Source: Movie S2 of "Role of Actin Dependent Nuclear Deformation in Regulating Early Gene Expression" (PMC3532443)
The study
The authors stimulate naïve CD4+ T cells, isolated from mouse spleen, with beads carrying surrogate antigens (anti-CD3 and anti-CD28), and ask how the shape of the nucleus, the cytoskeleton and signalling relate to the expression of early activation genes.

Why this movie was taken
It is one of a pair of live recordings of T cells with these beads, without (M−) or with (M+) a permanent magnet. This one is the M+ condition: the magnet is used to hold the 4.5 µm paramagnetic beads (force about 324 pN), to mimic immobile antigen-presenting cells. The T cells come from H2B-EGFP transgenic mice, so green reports histone H2B in nuclei; the antigen-coated beads are described as black or greenish black. The grey background appears to be a transmitted-light image (not stated for this movie). Confocal microscope, 37°C, 5 s per frame, printed clock 0 to 995 s. Scale bar 5 µm. Single panel.

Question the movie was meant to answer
What happens to the position and shape of the T cells, their nuclei and the beads over time when the beads are held by a magnet?

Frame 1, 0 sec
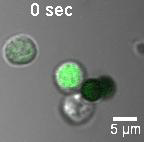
A naïve CD4+ T cell is a small, quiescent lymphocyte with a thin shell of cytoplasm around a large nucleus. Here each bead stands in for an antigen-presenting cell: anti-CD3 engages the T cell receptor complex and anti-CD28 supplies costimulation. In T cells generally, this triggers calcium and kinase signalling, remodels cortical actin and draws the microtubule-organizing centre toward the contact, so forces can reach the nucleus while early activation genes are being induced. Because the magnet holds the beads, a cell that pulls on one should tend to deform or move itself rather than drag the bead in, and the experiment asks whether cell and nucleus do so.

At 0 s the central T cell appears to touch one bead of an overlapping pair but shows no obvious response. Its H2B-EGFP-filled nucleus is round, about 5 µm across, and occupies most of a round cell, with no indentation or protrusion toward the bead. Below it, a cell without evident H2B-EGFP also abuts the bead; it may lack the reporter, be damaged, or have its nucleus out of focus. A dimmer H2B-EGFP cell stands apart with no bead, a useful unstimulated comparison. A single frame cannot show whether the apparent contact is adhesive or signalling.

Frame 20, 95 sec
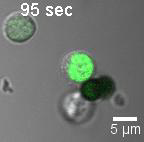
The H2B-EGFP T cell is probably adhering to the immobilised bead and repositioning around it. While the bead pair holds still, the cell travels about 3 µm along the bead's surface, mostly after 30 s, and separates from the unlabelled cell by 80–95 s. The unattached cell drifts nearly 5 µm over the same time, so keeping contact argues for a real bond, though flow could help swing the tethered cell.

Inside the cell, the nucleus becomes eccentric. By 80 s it lies toward the bead side with cytoplasm trailing opposite, and at 95 s its edge meets the bead. Actin and microtubule forces from the contact could pull it there, but rolling could also change which side we see.

The nuclear signal dims and shrinks around 50 s, then returns larger and brighter. That is too fast for histone turnover, so the nucleus probably shifted through the confocal plane; its apparent growth is not evidence of swelling.

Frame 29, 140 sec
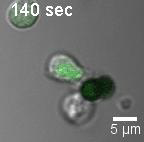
The T cell switches from a round, passive-looking state to a polarised one, with its nucleus stretched toward the held bead. Until 120 s cell and nucleus stay round against the bead. By 125 s the cell body has backed off, but thin strands span the gap; at 130 s two stouter processes reach the bead, and by 140 s the cell is pear-shaped with its narrow end toward it. These bridges strengthen the case for adhesion. The body moves away while a nearby free particle drifts the other way, so flow alone is a poor explanation. Actin-driven protrusion probably contributes, though the first strands could be membrane drawn out from existing bonds.

The nucleus deforms last: still roundish at 130 s, it is about twice as long as wide at 140 s, tapering into the narrow end. Pulling through actin or microtubules, or squeezing by cortical actomyosin, could do this. Dimmer H2B-EGFP and altered cell outline suggest another focal shift, so nuclear shrinkage cannot be inferred, and tilt may exaggerate the elongation.

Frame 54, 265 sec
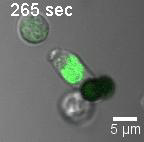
The T cell keeps a polarised, hand-mirror shape against the held bead, nucleus toward the contact and a granular tail behind. It is about 9 µm long at 160 s and about 10 µm at 185 s; the tail narrows from 175 s and by 200 s ends in a knob. This resembles the uropod of motile T cells, where myosin II contracts the rear; a similar squeeze probably operates here. On ICAM-1, anti-CD3 beads instead suppress T cell polarity (PMC2928276), so a persistent uropod suggests that this contact has not stopped the cell's motile programme. Its axis swings back and forth about the contact while the beads stay put, as expected of a cell anchored to a load it cannot drag. The bead-free cell drifts about 4 µm but stays round.

The nucleus deforms reversibly. At 155 s, with bright H2B-EGFP, it is nearly twice as long as wide, so the earlier stretching was not just a tilt effect. It is rounder by 200 s, then oval with a shallow notch facing the tail at 265 s. Fluctuating cytoskeletal load could explain this, though rotation and refocusing contribute. A thin band of pale cytoplasm now separates nucleus and bead, so the bead is not directly pressing on it.

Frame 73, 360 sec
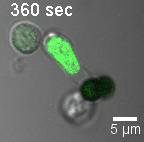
The tethered T cell is now drawn out between its uropod-like rear and the immobile bead. The cell spans about 9 µm from bead to rear at 265 s and about 12 µm at 360 s. A pale neck appears by 295 s and lengthens most after 310 s, while the beads stay put. The neck is probably an adhesive process under tension, the counterpart of a motile T cell's front, stretched by crawling or contraction of the body, perhaps helped by flow. Behind the nucleus, the granular tail and its knob persist until about 330 s, so the cell keeps its front-to-rear order; the rear then blurs, and at 360 s only a small bright tip is visible there.

The nucleus changes shape within this stretch instead of simply elongating. It is compact, about 5 µm, near 295 s, then sends a narrow lobe toward the tail around 300–310 s, as if squeezed between organelles and cortex. By 360 s it is club-shaped, about 9 µm long and twice as long as wide, tapering toward the neck and leaving a gap of about 2.5 µm to the bead. Cortical squeezing or cytoskeletal pulling could produce this. H2B-EGFP dims through 345 s and then recovers, so the focal plane shifted and nuclear area cannot be compared.

The bead-free cell touches the T cell's rear at about 285–290 s and again by 360 s, but remains round.

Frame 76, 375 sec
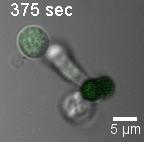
The tethered T cell is probably pivoting on its anchor, swinging its body out of the focal plane while its neck stays attached to the held bead. H2B-EGFP is bright at 365 s, much dimmer at 370 s and almost gone at 375 s, as the cell's outline blurs. The beads and both neighbouring cells keep their appearance, so a general focus drift is unlikely. Histone loss or bleaching is also improbable in 10 s, especially as the bead-free cell keeps its dim signal.

Before this, at 365 s, the granular rear with a small knob reappears behind the nucleus, so the cell still has a uropod-like end, and the nucleus remains at least twice as long as wide through 370 s. The elongation therefore persists briefly, but nuclear shape at 375 s is unreadable. The cell's apparent shortening, from about 12 to 10 µm, may be tilt rather than contraction.

Between 370 and 375 s the bead-free cell shifts about 1.5 µm in the same direction as the T cell's rear, so flow or contact between them may contribute to the swing.

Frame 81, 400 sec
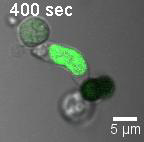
The tethered T cell pivots back into the focal plane, which shows that its nucleus was not lost and makes a lasting rounding unlikely. The rear stays blurred as it swings to the other side through 385 s. H2B-EGFP then returns from the bead end rearward, faint at 385 s and bright along the nucleus by 395 s, while cell length recovers from about 9–10 to 12–13 µm. That sequence fits a body tilting about a fixed anchor, so the earlier shortening was probably mostly foreshortening.

The nucleus is now about 9 µm long, about twice its width, and bends with the cell body. It has a shallow indentation on the concave side and lies only about 1 µm from the bead. Lateral cortical squeezing, probably actomyosin, would mould it this way, though pulling through the cytoskeleton could add stretch. The granular uropod-like rear persists behind it.

Between 395 and 400 s the rear swings against the bead-free cell, which shifts about 3 µm the same way but remains round. Pushing or local flow could explain this.

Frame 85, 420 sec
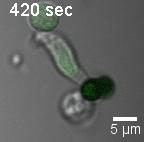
The T cell swings its body around the bead anchor and straightens, and its nucleus straightens with it. By 410 s the sharp bend and concave notch in the H2B-EGFP nucleus have mostly smoothed out, leaving a capsule about 8.5 µm long. The notch therefore probably followed the cell's bending, although rolling could also hide it. Cell length reaches about 14 µm by 420 s, and the nucleus lies about 2 µm from the bead behind a clear neck. This fits a body under tension against a bead it cannot drag.

H2B-EGFP drops sharply from 410 to 415 s and further by 420 s as the cell outline changes, so the body has again left focus; the apparent nuclear narrowing cannot be measured reliably.

The bead-free cell stays beside the granular rear, moving mainly before 410 s and then partly back, while a free particle drifts about 8 µm the opposite way. Uniform flow therefore explains the swing poorly; cell–cell adhesion or pushing is possible. The bead-free cell remains round.

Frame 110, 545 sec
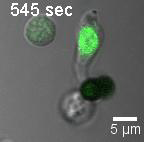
The T cell stays anchored to the held bead while its nucleus is carried away from the contact, and a lengthening neck takes up the stretch. The body swings one way by 460 s, leaving focus, then sweeps back through roughly 70° by 545 s around beads that do not move. H2B-EGFP is strong through most of 480–545 s, making nuclear shape more comparable: the nucleus stays about 8 µm long and 5 µm wide in the bright frames to 540 s. Meanwhile the gap to the bead grows from about 1.5 to over 4 µm as a neck about 2 µm wide lengthens, and the cell stretches from about 12.5 to 14 µm. Cell stretch thus need not lengthen the nucleus, favouring local cortical squeezing over simple end-to-end pulling, though tilt may contribute.

At 535 s the nuclear front dims to a faint taper inside the narrowing cell, and at 545 s the bright part is only about 6.5 µm long with a faded front. The front has probably slipped partly out of focus, so this is not evidence that the nucleus shortened.

The rear broadens into membrane lobes by 525 s, then narrows to a knob at 545 s, probably through cortical remodelling and contraction. The bead-free cell repeatedly meets and leaves this rear and stays round, so any adhesion between them is weak or brief and cannot explain the whole swing.

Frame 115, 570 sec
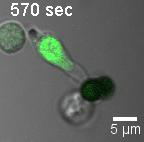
The T cell pivots roughly 50° about its bead anchor, mostly after 555 s, and its nucleus reaches into the neck as a teardrop. H2B-EGFP shows a rounded rear about 4.5–5 µm wide and a narrow extension about 2 µm wide toward the bead, making the nucleus about 8.5 µm long. The extension matches the narrowing cell, as expected if a contracting cortex squeezes the nucleus into a constriction; pulling by cytoskeletal links could look the same. Faint H2B-EGFP already fills this tapered region from 550 s, while the whole nucleus dims and recovers, so the extension was probably partly out of focus rather than newly formed.

The beads stay put as the cell spans about 15 µm. Its rear spreads into a thin membrane lobe at 555 s, then gathers into a dark knob, suggesting continued cortical remodelling. This rear meets the bead-free cell around 560 s, which then moves about 5 µm ahead of it, pushed or carried by shared flow, and stays round.

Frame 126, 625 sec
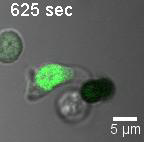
The T cell now bends at its neck as well as pivoting, swinging back and forth about the bead before its body folds toward the unlabelled cell. It stays joined to the held beads throughout, so the adhesion survives repeated reversals. The last swing, roughly 40° after 615 s, is the largest. The bead-free cell separates from the rear by 580 s, so direct pushing is unlikely to drive these swings. It moves about 2 µm the same way during the last one, so flow may still add to active bending.

The nucleus becomes blunter, changing from a teardrop to an ovoid with a short, dim taper. It remains 7–8 µm long, and at 605 s bright H2B-EGFP fills a wider front, consistent with relaxed squeezing at the neck, though rolling could look similar. At 625 s its concave edge follows the bend, again linking nuclear and cell shape.

The rear knob spreads into lobes and a side bump, then a broad, angular tail, probably through cortical remodelling.

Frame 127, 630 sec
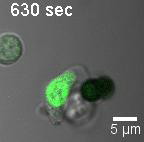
The T cell jackknifes around its bead-anchored neck, folding its body against the unlabelled cell and bending its nucleus with it. In 5 s the nucleus turns by about 40°. Its rear sweeps roughly 6 µm while its front stays within about 1 µm, so the cell hinges at the neck rather than swinging as a rigid rod. The beads barely shift and the bead-free cell moves under 1 µm, making uniform flow a poor sole cause. Asymmetric actomyosin contraction or recoil of the bent neck is more likely. The unlabelled cell shifts about 1.5 µm away from the approaching body, probably pushed.

The nucleus remains about 8 µm long but becomes comma-shaped. H2B-EGFP brightens in its narrow front lobe, about 2.5 µm wide. That lobe was already faintly visible, so it probably came into focus as the cell turned, with bending and squeezing at the neck shaping it.

The broad rear is now a tapered granular tail with a rounded side bulge, possibly a bleb.

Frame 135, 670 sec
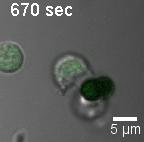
The T cell unfolds from the unlabelled cell and draws its long body into a compact, curved shape while still tethered to the held bead. By 645 s it is hooked around the bead, its rear stretched to a dark knob along the unlabelled cell. That rear then pulls free and shortens to a small point by 670 s, when cell length is roughly 9 µm instead of 13. Rear contraction by actomyosin probably contributes, but tilting on the anchor would also foreshorten the cell. The body swings opposite to the bead-free cell's slow drift of about 2 µm, so shared flow explains this poorly. The unlabelled cell, shifted about 2.5 µm by 645 s, was probably pushed.

The nucleus first straightens: at 635 s bright H2B-EGFP fills its front lobe, so the narrow comma was transient or partly out of focus. From 645 s the signal shrinks to a rounded patch, then becomes a dim bean facing the bead by 670 s. The cell's altered outline suggests it left the focal plane, so nuclear rounding is not established.

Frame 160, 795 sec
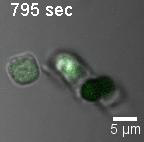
A second H2B-EGFP cell arrives and joins the bead-held cluster already polarised. It is pointed at 730 s and trails a thin, knobbed, uropod-like tail at 755 s, before touching either bead in view, so polarity may not need bead contact; earlier stimulation out of view remains possible. It covers about 10 µm of curving path from 730 to 775 s. A free particle shares its early direction but not its later one, so active crawling probably adds to drift. At 760 s it abuts the unlabelled cell as a rounded cell, its tail retracted or turned out of view. The bead-free cell, round until now, becomes only slightly angular by 795 s, weak evidence of polarisation.

The original T cell stays beside the immobile beads. Its nucleus elongates broadside to the bead by 730 s, roughly twice as long as wide, which fits cortical flattening better than pulling toward the contact.

At 780 s a small body without visible H2B-EGFP appears on the far side of the bead pair, probably the unlabelled cell swept around it. At 785 s a nucleus beside the bead shines with far stronger H2B-EGFP than the sharply focused newcomer showed, so this is probably still the original T cell. By 795 s it is elongated and points at the bead, but the newcomer is no longer separately identifiable, so overlap could distort that shape.

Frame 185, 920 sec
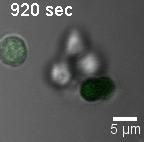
The original T cell probably pulls back from the held bead on a pale neck, returns, and retreats again before the whole cluster leaves the focal plane. Overlap obscures its nucleus until 860 s. Strong H2B-EGFP at 865 s, far above the newcomer's level, then identifies it, with companion bodies beside it and at its rear. Two fine edges run from the body to the bead at 860–865 s and again, about 5 µm long, at 890–895 s, with pale cytoplasm between them. They look like the sides of a broad adhesive process, though separate membrane tethers cannot be excluded. Between 870 and 885 s the cluster folds back against the bead, so the retreat is reversible. The beads stay put, and crawling, contraction or flow could pull on the neck.

The nucleus looks about 8 µm long and twice as long as wide at 860 s, but at 865 s, with H2B-EGFP brighter, it is about 8 by 5.5 µm. The slimmer outline was therefore probably partial focus or rotation. Broad contact has gone, so compression against the bead cannot explain the remaining elongation; cortical squeezing fits better.

H2B-EGFP weakens, partly recovers at 890–895 s, then fades. Three blurred bodies remain at 920 s while beads and bead-free cell stay sharp, so the nuclei have left focus. The bodies' identities and continued attachment are uncertain.

The bead-free cell, irregular until about 830 s, rounds again and later drifts off.

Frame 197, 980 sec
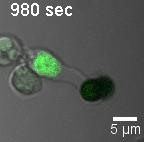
The original T cell is probably the one still anchored to the immobile bead, and it pivots back into focus trailing two companion cells. Its nucleus reaches the strong H2B-EGFP level seen earlier in this cell, whereas the sharply focused round companion is about as dim as the newcomer was. From 940 to 960 s a pale process becomes continuous from body to bead, so the attachment survived the excursion. It is a broad neck, its two edges about 3 µm apart. The other companion is vacuolated and possibly damaged; by 980 s weak H2B-EGFP is visible in it too. The cluster jumps away from the bead between 930 and 940 s as the bead-free cell drifts the same way out of view, so flow probably helps load the neck.

H2B-EGFP reappears first at the bead end at 960 s and is bright by 980 s, as expected of a tilted body settling into the plane. The nucleus is egg-shaped, about 6.5 by 4.5–5 µm, and lies 5 µm from the bead. It is shorter than at 865 s although the cell spans about 12–13 µm, so cell stretch alone does not set nuclear shape. Tilt could also contribute.

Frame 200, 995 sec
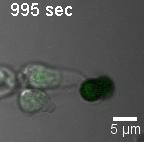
The bead-anchored T cell ends the recording still tethered, carrying its two companions around the immobile bead as one linked group. It pivots a few degrees one way through 990 s, then swings back about 20–25° in the last 5 s. The nucleus moves about 4 µm and the vacuolated cell, farthest from the bead, about 8 µm. This matches rotation about the anchor, so the companions are probably stuck to the cell's rear. Flow on this long, loaded tether could drive the swing, perhaps with active bending of the neck.

The nucleus stays blunt and wedge-like until 990 s, flattened beside the round companion, while the neck is drawn to nearly 6 µm. Again, neck stretch does not by itself lengthen it. H2B-EGFP then falls abruptly to a dim patch, as the group probably tilts out of focus; final nuclear shape is uncertain.

The vacuolated companion brightens at 985–990 s with patchy H2B-EGFP around its vacuoles, stronger than in the round companion. If it is the cell that looked unlabelled beside the bead, its nucleus was probably out of focus earlier. The round companion shows a small bleb-like bulge at 995 s, possibly from weakened cortical attachment, though its earlier pale margin may simply have turned into view.

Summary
Anti-CD3 and anti-CD28 on the bead engage the T cell receptor and CD28. In T cells generally this remodels actin and microtubules, which can load the nucleus. Here the magnet-held bead acts as an anchor, so cell force and any flow deform or swing the cell instead of moving the bead. The H2B-EGFP cell slid round along the bead until about 95 s, then polarised at 125–140 s, its nucleus stretching last. A uropod-like tail formed behind the nucleus and a pale neck later grew in front of it. To 630 s the cell, up to 15 µm long, pivoted and bent about this anchor while its nucleus became club-, teardrop- and comma-shaped. It looked compact at 670 s, partly through tilt. A second, dimmer H2B-EGFP cell joined by 775 s and cells overlapped. The strong H2B-EGFP at 785, 865 and 980 s suggests that the original cell stayed tethered to the end, with two companions at its rear.

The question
The movie answers this partly. The beads hardly move, while the T cell travels, stretches and pivots around them (0, 360, 545 and 995 s). The nucleus changes from round, about 5 µm (0 s), to elongated, about 9 µm (360–400 s), and then keeps changing shape, so the response is neither steady nor one-way. It also shifts from beside the bead to over 4 µm away (545 s). Dimming at 375, 670 and 995 s reflects focal shifts, so nuclear area, volume and final shape are not established.

The M− movie separates two points. There the bead shifts about 6 µm with its cell in the first 120 s and about 15 µm more between 360 and 540 s, until it meets other beads. That cell also polarises, grows a tail and a neck, and stretches its nucleus to about twice its width by 450 s, while its bead is still moving. The magnet therefore seems to decide whether the bead moves, but is not needed for nuclear elongation. One followed cell per condition cannot show whether it changes timing or degree.

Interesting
Nuclear and cell elongation can separate: the nucleus stays about 8 µm long as neck and cell lengthen from 480 to 540 s, and it is blunt in a long cell at 980 s. Local cortical squeezing may shape it more than end-to-end pulling. I am moderately sure, because tilt and out-of-focus tapers interfere. Fast 3D imaging with myosin II inhibition or disruption of nucleus–cytoskeleton links would test this.

The cell keeps a uropod-like rear for minutes while attached. Receptor stimulation usually collapses the uropod into a compact, cup-like cell within minutes (PMC3459186), and anti-CD3 beads suppress polarity in T cells migrating on ICAM-1 (PMC2928276). This neck may therefore be a motile front adhering to a small bead rather than a stable synapse. Anchoring is fairly sure, its signalling state and force source unsure. Actin, centrosome and calcium imaging, with non-stimulatory adhesive beads under controlled flow, would separate these.

The newcomer has a tail by 755 s before touching a bead in view, so polarity need not require bead contact. I am fairly sure of the shape, but earlier stimulation off-screen is possible. Tracking bead-free cells with a calcium reporter from the start would test it.

